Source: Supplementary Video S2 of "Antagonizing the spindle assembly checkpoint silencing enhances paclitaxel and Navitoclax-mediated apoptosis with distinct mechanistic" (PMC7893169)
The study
The authors film single NCI-H460 cells (human non-small cell lung cancer line) to measure how long mitosis lasts and what becomes of each cell. They compare the microtubule drug paclitaxel, siRNA against the checkpoint-silencing protein p31comet, the BH3-mimetic Navitoclax, and combinations.

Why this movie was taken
It is the example for paclitaxel alone at 10 nM, a low dose, to be compared with control siRNA cells and the other treatments. Label-free differential interference contrast (DIC) imaging, 63x objective, 37 °C and 5% CO2; there is no fluorescent marker, and grey shading reflects optical relief. Single panel. Frames were taken every 10 min; the printed clock runs from 00:00 to 01:30, which fits hours:minutes over 10 frames. This is a short excerpt of recordings lasting up to 72 h. No scale bar is stated. The authors scored mitotic entry by cell rounding, and death by cell retraction and membrane blebbing.

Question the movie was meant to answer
How does a cell in 10 nM paclitaxel behave around mitosis, how long does it take, and what is its fate?

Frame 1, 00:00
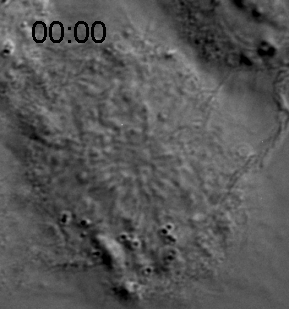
The subject is a human NCI-H460 lung cancer cell, and the question is how a low dose of paclitaxel affects its passage through mitosis. Normally, microtubules growing from two spindle poles capture the condensed chromosomes at their kinetochores and align them. The spindle assembly checkpoint blocks anaphase until every kinetochore is attached, after which the chromatids separate and the cell cleaves in two. Paclitaxel binds and stabilises microtubules. In breast cancer lines, low-nanomolar paclitaxel makes many spindles multipolar early in mitosis without a lasting arrest; some then gather their poles into two and divide almost normally, while others missegregate chromosomes (PMC10602348). High doses instead keep the checkpoint signalling for hours, ending in death or slippage.

The cell already appears to be in early mitosis, probably prometaphase. No smooth nuclear outline or nucleoli are evident, and short rod-like elements radiate from a central area, as condensed chromosome arms would if arranged in a rosette around spindle microtubules. DIC shows only relief, so these could partly be organelles aligned along microtubules, and the number of poles cannot be read. The cell is still broad and flat, with thin processes reaching toward its neighbours, so rounding is slight or incomplete. Refractile granules, probably vesicles or lipid droplets, lie toward one margin, outside the rosette. No retraction or blebbing suggests death. Mitotic entry itself was not filmed, so the clock does not necessarily start there.

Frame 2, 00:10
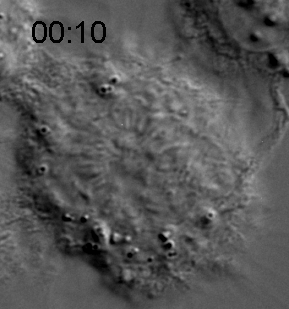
The cell is rounding up for mitosis, which supports the earlier reading that it had already entered. Its lower margins have drawn inward and its edge stands out in steeper relief, while fine strands, probably retraction fibres, still tie it to the substrate. In other cells, rounding comes from adhesion disassembly, RhoA-driven cortical actomyosin tension and osmotic swelling; it gives the spindle room.

Inside, rod-like elements, probably chromosome arms, still radiate around a central area, but now show most clearly as separate sets, one above the centre and another beside it, lying roughly at right angles. That would fit chromosomes held between more than two poles, as paclitaxel-stabilised microtubules can produce, but an ordinary prometaphase ring seen end-on could look similar. No single metaphase plate is evident, so the checkpoint is probably still active. Refractile granules now lie around more of the periphery, as if excluded from the spindle region, though a focus shift may have revealed some. No anaphase, furrow or blebbing is visible.

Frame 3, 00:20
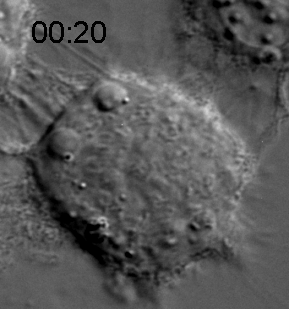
The cell is still in mitosis and has rounded further, its outline covering about a quarter less area than ten minutes ago, so cortical tension is probably still rising as its adhesions come apart. Its side facing the upper-left neighbour has drawn in to a taut edge, leaving straight retraction fibres across the gap, and relief along the whole margin has steepened as the body thickens.

Two smooth, organelle-free domes have appeared near that edge within ten minutes. They could be blebs, where pressurised cytoplasm pushes out membrane that has briefly detached from the actin cortex. Their relief has the same sense as the cell body's, which argues against watery vacuoles. However, blebs are rarely seen in early mitosis in other cells (PMC7423972), so smooth inclusions inside the cell remain possible. Without shrinkage of the body or widespread blebbing, two domes do not indicate death.

The rod-like sets have blurred into scattered texture. Chromosomes may have moved, or thickening may have shifted the focal plane, so the multipolar reading gains no support. With no plate, anaphase or furrow visible, a continuing checkpoint delay is plausible but not shown.

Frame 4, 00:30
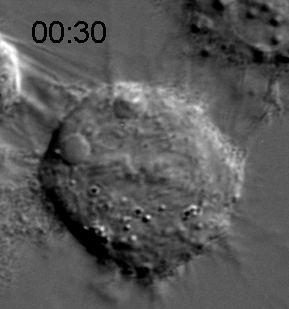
The cell is still in mitosis and is nearing a sphere, so rounding has continued without anaphase or a furrow. Its pointed left corner has drawn in as the upper-left neighbour's margin pulled back, leaving fibres across a wider gap; contraction by either cell could have broken that contact.

Inside, fine, nearly parallel striations now run across the middle of the cell, with refractile granules mostly on one side. This is probably a spindle region, where bundled microtubules and chromosomes exclude larger organelles. The shared direction favours one dominant axis over the multipolar arrangement suggested earlier, but DIC in one focal plane cannot count poles. No convincing metaphase plate is visible, so unattached kinetochores may still be keeping the checkpoint on.

The bleb reading now looks weaker: one smooth dome persists and the other has probably become a darker hollow, whereas ordinary blebs retract within a minute or two. Vacuoles are a plausible alternative. Nothing indicates death.

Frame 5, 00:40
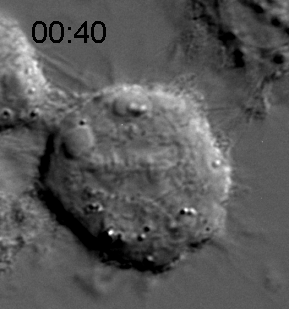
The cell is probably gathering its chromosomes into a metaphase plate. A band now crosses its middle, with relief along both long edges and short transverse striations, as chromosomes seen edge-on with projecting arms would look. The spindle axis would then run across this band, so the parallel striations in my last note were more likely the forming plate than spindle fibres. A single plate favours a largely bipolar spindle despite paclitaxel, though DIC could miss an extra pole or a few unaligned chromosomes. With no separation or furrow visible, the checkpoint may still be on.

The cell has drawn in further on its right side, leaving fine fibres and a ruffled or microvillus-rich margin. The upper-left neighbour has spread back and touches it again, so that gap reflected the neighbour's own motility.

Both smooth domes remain after twenty minutes, too long for ordinary blebs. The apparent hollow again has raised relief, weakening the vacuole reading; their identity is unresolved. Nothing indicates death.

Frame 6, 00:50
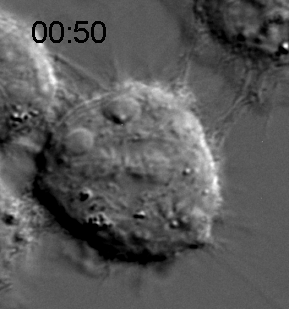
The cell is probably still held at metaphase or late prometaphase. The band persists across its middle with the same orientation, which supports a single dominant spindle axis despite paclitaxel. The band is now fainter and looks somewhat broader, with short lines along both long edges. That could be a loosely aligned or tilted plate, a small focus change, or the very first separation of chromatids. With no clear gap between two chromosome sets, no elongation and no furrow, I would not call anaphase. A few unattached kinetochores could be keeping the checkpoint on, but that cannot be seen here.

The cortex is still tightening: the right margin has drawn in a little more, and the side facing the upper-left neighbour is now a smooth arc with fine parallel ridges, probably membrane folds or cortical actin. Fibres still anchor it.

Both smooth domes remain, rounder and inside this arc, so they are inclusions or bulges on the upper surface rather than blebs at the edge. Nothing indicates death.

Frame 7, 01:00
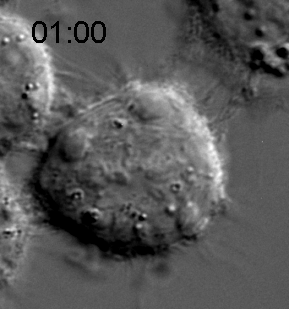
The cell is still in mitosis after at least an hour, and its chromosomes are no longer visible as a clear plate. The band across its middle has broken up into irregular, patchy texture, with faint striations toward the upper side. The plate may have tilted or lost alignment, or chromatids may have begun to separate. However, granules in the neighbours also look different, so a focus shift could explain much of this. With no two distinct chromosome masses, elongation or furrow, anaphase is not shown. The bipolar reading is neither strengthened nor refuted. Untreated NCI-H460 cells scored the same way averaged 40 ± 23 minutes from rounding to two daughters (PMC6274318). This cell has therefore passed the usual duration, as a modest paclitaxel delay would produce, but it is still within the normal spread.

The cell remains rounded and anchored by fibres. Smooth bulges now lie at the upper edge, the left side and, newly distinct, the lower right. If the first two are the earlier domes, the upper one has slid along the margin by about a sixth of the cell's width while the left one has hardly moved. They are therefore not fixed to each other; bulges carried by the cortex or inclusions just beneath it would both fit. The cell has not shrunk or begun widespread blebbing, so nothing indicates death.

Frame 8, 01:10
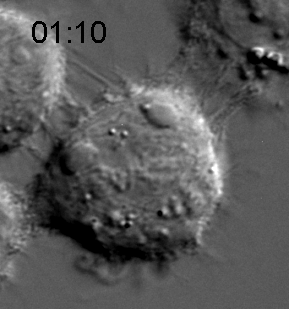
The cell is still in mitosis at least 70 minutes after it was first seen there, with no anaphase or cleavage. It stays round and has not lengthened, and its margin shows no furrow. Fine, nearly parallel striations have reappeared through the middle, with short curved elements beside them. These are probably chromosome arms or spindle-aligned material, so the patchiness in my last note was probably at least partly a focus change rather than a lost plate. They do not form a convincing plate or two separated sets, so alignment and pole number remain open. Continued checkpoint signalling from poorly attached kinetochores would fit, but is inferred.

The upper dome now has a sharp oval outline inside the margin, and the left one persists too. That weakens my suggestion of slow cortical protrusions and again favours inclusions, of unknown nature. The lower-right bulge is no longer distinct.

The upper-left neighbour has moved closer, and fibres still span the gap. Without shrinkage or widespread blebbing, nothing indicates death.

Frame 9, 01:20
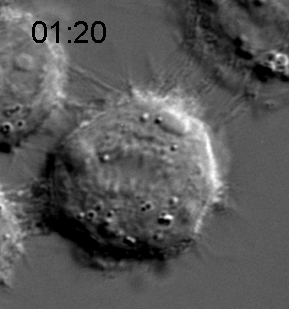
The cell is still in mitosis after at least 80 minutes, and its chromosomes have probably returned to an ordered arrangement around one main axis. A smooth zone now crosses the middle, bordered on its lower side by a row of short transverse streaks and on its upper side by an irregular curved band. The streaks look like chromosome arms. This could be a broad metaphase plate with arms projecting from both faces, much like the band at 00:40, or early anaphase with two chromosome sets beginning to part around an organelle-free midzone. Without cell lengthening, a furrow or clearly distinct masses, I favour neither firmly. Either reading supports a largely bipolar spindle despite paclitaxel, though lagging chromosomes or an extra pole could be missed. If this is anaphase, the checkpoint has just been satisfied.

Granules lie mostly outside this zone, consistent with spindle exclusion. The cortex remains taut and anchored by fibres. The upper oval inclusion persists, while the left one is now indistinct. The cell shows no shrinkage or widespread blebbing to suggest death.

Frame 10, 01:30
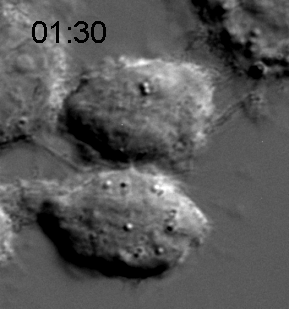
The cell has divided: since the last frame it has finished anaphase and nearly completed cleavage into two daughters of similar size. A deep furrow separates them, leaving a small cone-like contact, probably the intercellular bridge compressed around remaining spindle microtubules. Abscission is not shown. The furrow runs roughly parallel to the earlier band, as expected when a bipolar spindle places RhoA and its actomyosin ring midway between separating chromosomes. Such speed makes early anaphase the likelier reading at 01:20. The study's control cell also goes from a streaked midzone to two daughters within ten minutes, so the exit itself looks normally fast.

The checkpoint was therefore probably satisfied at about 01:10 to 01:20, after at least 70 minutes in mitosis, rather than bypassed by slippage. Two daughters argue against the lasting multipolar spindle I suggested at 00:10. Extra poles could still have clustered, and in other cells tripolar anaphases sometimes yield two daughters when one furrow fails (PMC10602348).

Most visible granules lie in the lower daughter. Chromosomes and re-forming nuclei are not clear, so missegregation, which low-dose paclitaxel causes in other cells, cannot be excluded. Neither daughter shows widespread blebbing; this excerpt ends in division, with their later fate unknown.

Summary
A mitotic cell must round up, attach every chromosome to spindle microtubules and satisfy the spindle assembly checkpoint before it separates chromatids and cleaves. Paclitaxel stabilises microtubules and can disturb attachment. This NCI-H460 cell was still flat at 00:00, with radiating rod-like elements, probably condensed chromosomes, and no evident nuclear outline. From 00:10 to 00:50 it rounded, its outlined area falling by roughly 40%, as actomyosin tension and loss of adhesion would produce, while retraction fibres kept it anchored.

A band across its middle at 00:40–00:50 was probably a metaphase plate. The band lost definition at 01:00, partly from focus, and ordered striations returned at 01:10. At 01:20 a smooth zone bordered by streaks fitted a broad plate or early anaphase. By 01:30 a deep furrow had split the cell into two similar daughters, so one dominant spindle axis probably directed division, despite an early hint of multipolarity. Checkpoint activity and pole number were inferred, never seen directly.

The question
The movie answers partly. In 10 nM paclitaxel this cell rounded, stayed in mitosis and divided in two without slippage or death (00:10 to 01:30). By the authors' rounding criterion, entry falls near 00:00–00:10, so mitosis lasted roughly 80–90 minutes to cleavage. Condensation probably began earlier, making this a minimum. Anaphase onset most likely fell between 01:10 and 01:30.

Comparison suggests a modest delay. Untreated NCI-H460 cells averaged 40 ± 23 minutes from rounding to two daughters (PMC6274318), so this cell took about twice the mean, near two standard deviations above it. The study's control cell (Video S1), already round at its first frame, passed from a plate-like band to two daughters in about 20 minutes; here that took about 50. The extra time was spent before anaphase, as slower attachment under paclitaxel would predict, but one cell per condition cannot prove a drug effect. Frames 00:20, 00:50 and 01:10 show rounding and its persistence; 01:30 shows division. Chromosome segregation and the daughters' later fate are not shown.

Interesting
Two smooth domes were present by 00:20. The left one persisted for about 50 minutes and the upper one for about an hour, sliding along the margin after 00:50; neither is evident at 01:30, and none is obvious in the control cell. They could be vacuoles, swollen endosomes or surface bulges; ordinary blebs retract within a minute or two (PMC4632591). I am confident they persist, unsure what they are. Membrane, fluid-phase dextran and actin labels with z-stacks, with and without drug, would test this.

The plate-like band appeared, faded and was followed by renewed order. Alignment may be unstable under paclitaxel, with attachments repeatedly lost, but focus drift is at least as likely. Imaging labelled histone, tubulin and Mad2 in z-stacks would separate these and reveal pole clustering or missegregation.

Most visible granules at 01:30, about nine against two, lie in the lower daughter, following their earlier concentration on that side. Organelles may be inherited unequally, possibly influencing daughter fate. My confidence is low, because one focal plane may miss granules. Lysosome and lipid-droplet dyes, volumetric counts and daughter tracking would test it.

